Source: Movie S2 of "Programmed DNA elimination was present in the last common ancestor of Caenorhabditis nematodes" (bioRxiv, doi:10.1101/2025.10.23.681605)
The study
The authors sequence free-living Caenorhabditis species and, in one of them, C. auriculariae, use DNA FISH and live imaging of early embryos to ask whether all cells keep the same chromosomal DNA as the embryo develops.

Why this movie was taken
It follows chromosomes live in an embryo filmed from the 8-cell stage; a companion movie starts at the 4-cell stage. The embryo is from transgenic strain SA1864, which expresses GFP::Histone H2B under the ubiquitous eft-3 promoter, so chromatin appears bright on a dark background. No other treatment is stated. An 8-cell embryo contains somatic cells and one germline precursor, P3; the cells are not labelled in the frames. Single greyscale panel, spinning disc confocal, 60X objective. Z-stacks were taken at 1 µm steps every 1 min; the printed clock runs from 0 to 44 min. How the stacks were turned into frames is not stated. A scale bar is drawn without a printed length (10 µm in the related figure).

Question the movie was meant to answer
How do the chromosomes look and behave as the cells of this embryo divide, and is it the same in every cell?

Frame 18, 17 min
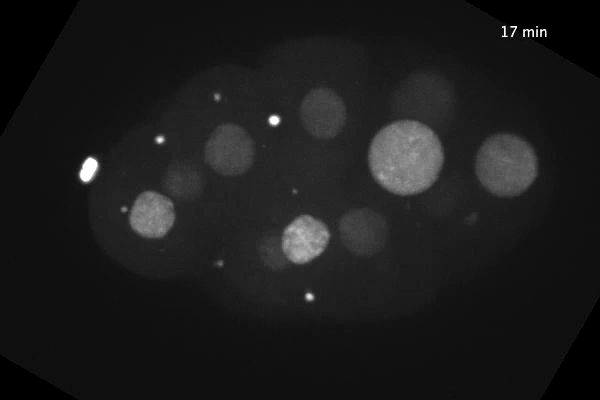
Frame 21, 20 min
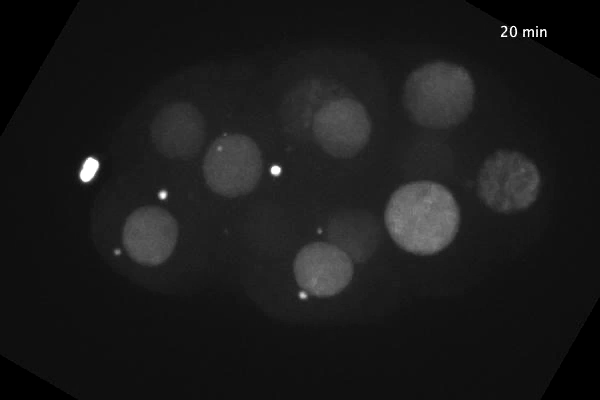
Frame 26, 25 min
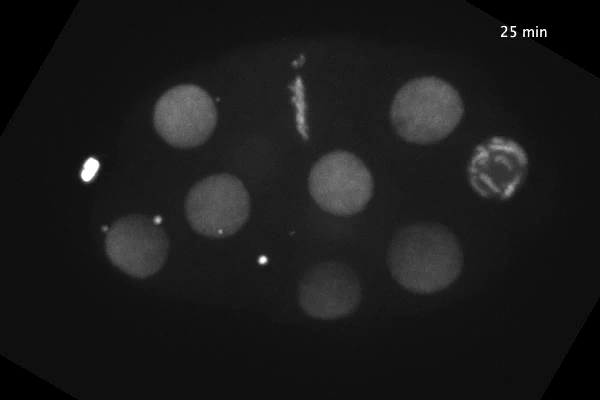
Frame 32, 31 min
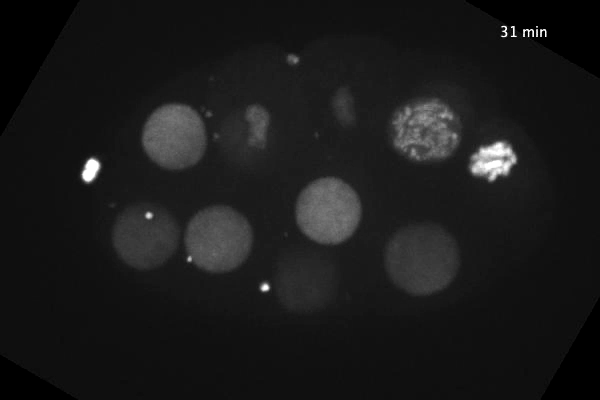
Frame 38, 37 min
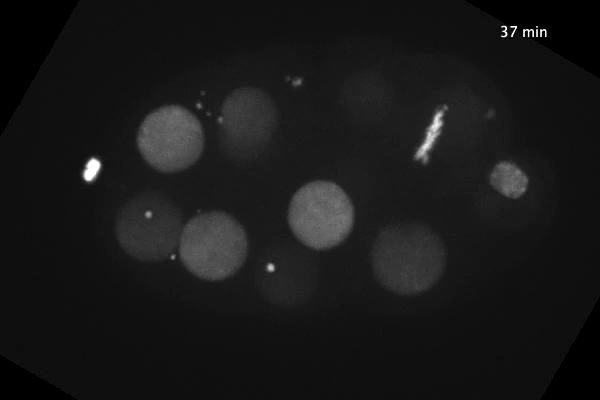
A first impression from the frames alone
P3 candidate condenses few long strands at the nuclear periphery, while shedding cells show many short rods. Seen: at 22-28 min its strands are long and few, and lie around the rim with a fairly empty centre. Shedding cells fill the nucleus with many short rods while the envelope still holds. Inference: its chromosomes may be unbroken and perhaps tethered to the envelope, while somatic chromosomes are already broken. Its smaller nucleus and the focal plane could exaggerate the rim pattern.

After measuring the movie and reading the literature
Germline precursor keeps long chromosomes; somatic cells show short pieces
In this worm embryo the one germline precursor condenses fewer, longer chromosome strands than the five body-cell nuclei measured beside it, as the authors report for DNA elimination, and its ring-like layout is not clearly special because a 4-cell body-cell precursor shows it too.

Three tests the claim needs cannot be run here: full rod counts (no z-stacks), telomere FISH on these nuclei, and an envelope marker. The movie holds one embryo and one P3.

Caenorhabditis auriculariae removes DNA from its body-cell lineages, in most of them at the mitosis of the 8-cell stage. The first reader saw that the posterior-most cell condenses a few long strands around the rim while other cells fill with short rods. The source figure names that cell P3, the germline precursor, and its later neighbour E.

The contrast is there. P3 shows long curved strands and an open centre; the AB granddaughters show short rods while nuclear haze persists. The fair control is E, with the same nuclear radius: P3 gives 8-10 segments per frame, median 1.98 um, E 12-17, median 1.43 um. Over 54 segmentation settings, five of five somatic 8-cell nuclei had more and shorter segments than P3 in at least 51.

Some measurements go against the reading. The longest strand does not separate cells, count per area in ABpl equals P3, and the four 4-cell nuclei, not yet cut, also give more segments than P3. So 'few' is partly nuclear size and overlap; strand length carries the case. By length the 4-cell nuclei do not differ consistently from P3, so shortness arises in the 8-cell soma.

The paper's chromosome numbers, 6 germline and 13 somatic, and the loss of telomere signal in somatic but not P3 interphase support cutting. That the rods are already severed before envelope breakdown is inferred.

Tethering is not supported. P3 strands lie slightly outward, more than in its mother P2 (54 of 54 settings) and E (47), but not clearly more than in somatic-fated EMS (32 of 54). A plane through a small nucleus with few strands would also look like a ring, and the frame processing is not stated.

One side result is weak: P3 takes about 7-8 min from condensation to collapse, against 3-5 min in seven other nuclei. The haze measure of breakdown fails in P3.

The paper already states the main point and prints this P3 nucleus. A fixed embryo in Fig. S12 also has long germline rods, without a ring. I found no discussion of rim layout, strand measurements or P3 timing. Intact germline beside fragmented somatic chromosomes is Boveri's classic picture in Parascaris. The observation stands; half the interpretation is the authors' own conclusion and the other half is unsupported.

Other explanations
(a) P3-specific envelope tethering, about 7%. For: more peripheral than P2 in 54/54 and E in 47/54 settings. Against: EMS matches it (P3 higher in 32/54, EMS median slightly higher); effect small; no envelope marker. (b) Optical plane through mid-nucleus makes the ring: contributes, about 60%; frame processing is not stated. Does not explain longer strands than E. (c) Smaller nucleus: explains part of the low count against AB and 4-cell nuclei, but not E, of equal radius. (d) Somatic rods only more compacted, not cut: about 7%. Against: genome and telomere data; long strands in 4-cell nuclei at late prophase. Not excluded by the movie alone. (e) Saturation: P3 strands are resolved at low gain in frame 29; AB rods partly saturate and merge, which would lengthen them and work against the result.

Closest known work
Nearest is the source paper itself, PMC13370393 (read through its DOI): same contrast, same nucleus printed; it lacks strand measurements and comment on the rim. PMC9894435 (opened, passages): Boveri's Parascaris drawing, germ-cell chromosomes intact beside fragmented pre-somatic ones; same contrast in another genus; in Ascaris eliminated DNA stays at the plate in anaphase, whereas here fragments leave before anaphase. PMC9071541 (opened, passages): review of that cytology. PMC3046480 (opened, passages): C. elegans chromosome arms contact the membrane via LEM-2 in mixed-stage embryos; interphase and not P-cell specific. PMC7255879 (abstract only): less CYB-3 in C. elegans P2 than EMS; a lead for slow P-lineage mitosis. Left as new: only the strand measurements, the P3/P2/EMS rim comparison and the tentative P3 timing.

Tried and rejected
Two early segmentations had poor outlines for P2, E or ABpl and were replaced by a check, then tested over 54 settings. Longest strand and count per area rejected as discriminators. Segment count rejected as evidence of intactness because 4-cell nuclei exceed P3. P3-only rim layout rejected because EMS equals it. Nuclear size as sole cause rejected with E. Haze loss rejected as a breakdown measure for P3.

